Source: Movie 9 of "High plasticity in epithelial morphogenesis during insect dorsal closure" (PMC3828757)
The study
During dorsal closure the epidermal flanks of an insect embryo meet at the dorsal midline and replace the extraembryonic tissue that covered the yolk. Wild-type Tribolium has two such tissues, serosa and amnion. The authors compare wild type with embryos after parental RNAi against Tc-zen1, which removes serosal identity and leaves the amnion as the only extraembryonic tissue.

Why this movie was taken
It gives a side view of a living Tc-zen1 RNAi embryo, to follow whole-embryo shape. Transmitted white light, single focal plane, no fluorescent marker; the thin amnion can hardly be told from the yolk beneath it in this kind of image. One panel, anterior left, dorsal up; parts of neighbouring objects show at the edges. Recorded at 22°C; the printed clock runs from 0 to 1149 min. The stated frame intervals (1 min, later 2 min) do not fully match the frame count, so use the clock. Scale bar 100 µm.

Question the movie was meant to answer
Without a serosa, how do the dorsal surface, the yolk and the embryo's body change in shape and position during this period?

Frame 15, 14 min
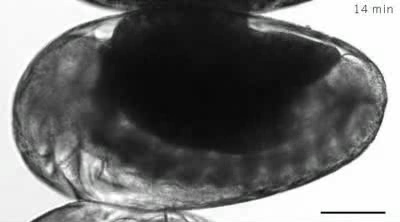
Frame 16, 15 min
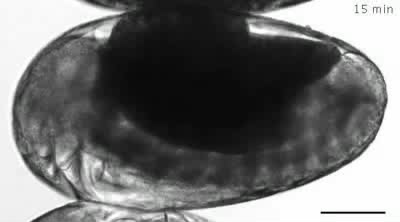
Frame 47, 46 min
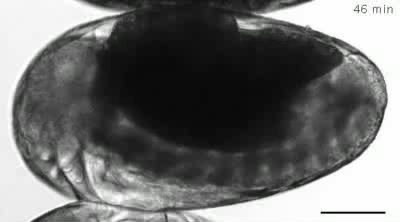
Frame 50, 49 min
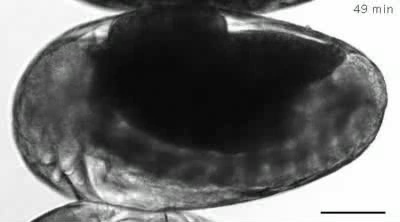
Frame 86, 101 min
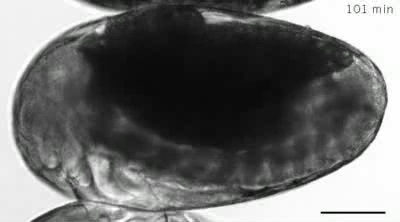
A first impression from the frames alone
Without a serosa, yolk pulses speed up as the bulge retreats, then fade. The notes log deep dips at about 17, 48, 77 and 97 min, then every 6-12 min to 187 min, with only shallow slits later. The interval shortens while the bulge shrinks, and activity drops once the back is level. Known work describes contraction waves in wild-type Tribolium membranes, so the pulsing has precedent. Its persistence with amnion alone and its acceleration are not explained by the background. Inference: the contractile source may be sensitive to area or tension, firing more often as the surface shortens and stopping when slack is gone. Contraction of the yolk surface, or a rhythm that simply changes with age, fits equally well. Late sampling every 2 min leaves only 3-4 frames per short cycle, so the fastest periods are approximate.

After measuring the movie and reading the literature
Back pulses quicken as beetle yolk bulge shrinks
In one beetle embryo lacking its outer membrane, the back dips rhythmically; the dips come faster (from about every 30 minutes to every 6 to 10) while the yolk bulge shrinks, then slow and weaken for hours instead of stopping when the back is level.

The needed tests come first. Whether the rate follows bulge shape or age could not be tested, and no second serosa-less embryo was filmed finely enough. What follows rests on one embryo.

During dorsal closure this embryo has only an amnion over its yolk, and a bulge of displaced yolk retreats forward. The first reader saw the yolk surface behind the bulge dip in pulses that quicken and then fade.

The pulses are real. The egg is still to within 0.05 pixel, while the fluid gap under the shell opens repeatedly and the yolk shifts at both ends. Peaks at 16, 48, 77, 97 and 107 min are followed by peaks 6-14 min apart until 187 min. The shortening holds when counted in frames, and 1-min sampling shows no comparable hidden dips early on.

The second half of the claim fails. Activity does not end when the back is level: 13 more pulses run to 431 min, mostly 12-24 min apart and weaker. Part of the fading is probably optical, because a level back leaves less gap to open.

Some findings are untidy. About 7 of 11 pulses peak posteriorly first, but two open near the bulge first. In the first four pulses the rear of the bulge seems to step forward 14-25 um, with partial slip-back in the first three, yet a shift test was not significant.

Other movies give limited support. A second serosa-less embryo, Movie 6, shows strong waves 10-15 min apart around bulge resorption, but its earlier intervals cannot be told from noise. Movie 5 shows no trend at 8-min sampling. Wild-type Movie 3 pulses about every 25 min without a trend; Movie 1 at about 15-40 min was not tested for one. All are sampled at 5 min or slower and at 25 C against 22 C, or otherwise not matched, so the contrast with wild type is weak.

The paper already reports these waves in this genotype, tied to the stage when excess tissue is confined to the anterior bulge, with zigzag tracks in Fig. 4. So pulsing without a serosa is not new. No interval or time course was found in the passages, Figs 4 and 6, or the supplement text searched; other figures were not viewed. A later study describes wild-type membrane waves at roughly constant frequency.

Best reading: known closure waves, with a changing rate seen in one embryo and not found in print. The layer that contracts and the cause of the changing rate are untested. Faster imaging of several embryos, and pinning the bulge, would decide.

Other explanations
1. Rhythm changes with developmental age, independent of bulge: fits equally, since age and bulge size change together; 50%.
2. Area or tension feedback that stops when slack is gone (first reader): the stopping part is contradicted by 13 later pulses over about 225 min on a level or nearly level back; a softer version in which geometry modulates rate remains; 30%.
3. Early dips missed by sampling: rejected (1-min frames).
4. Codec, drift or focus: rejected for codec and drift; focus change is unlikely because yolk outline moves coherently.
5. Yolk surface rather than amnion is the contracting layer: not excluded; nuclei that move in Movie 6 could be carried; 15% (a question of source, separate from rivals 1 and 2).
6. Body muscle twitches: unlikely for dips with slow relaxation lasting minutes; under 5%. The irregular jerks after 977 min (bottom panel) may be these.
7. Fading partly optical: once the gap has gone, the same contraction opens a shallower slit. Weak pulses could then be missed and late intervals overestimated.

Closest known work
Nearest: PMC3828757 (opened): same waves, same genotype, no intervals or time course. PMC12538966 (opened, passages): contraction waves in wild-type Tribolium extraembryonic membranes, mostly before and just after rupture, short contraction then longer relaxation, 'roughly constant frequency'; differs in stage, direction (anterodorsal to posteroventral), genotype and constancy. PMC4786423 (opened, passages): slow Tc-zen1 RNAi amnion withdrawal with tissue ruffling; no periodic pulses in passages returned. PMC11274815 (opened by search words): Tc-zen1 RNAi dilution series; no pulse passages. PMC3174941 (search result, not opened): Drosophila amnioserosa cell pulsations. Left as new: only the changing interval, fast then slow, in one Tc-zen1 RNAi embryo.

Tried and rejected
Not possible here: a second finely sampled Tc-zen1 RNAi embryo, finely sampled wild type at 22 C, and any test separating age from bulge shape. Rejected as causes: codec refresh, drift, early undersampling, clock error. Against or inconclusive: pulses persist on a level back; mixed direction; shift test of bulge steps not significant; edge tracking after frame 85 unreliable; Movie 6 early intervals look like shuffled noise, P=0.57, late burst marginal, P=0.045; Movie 5 no trend; WT Movie 3 regular, P=0.01; WT Movie 1 marginal, P=0.04 in one of four windows. The tests in a check are uncorrected for multiple windows.

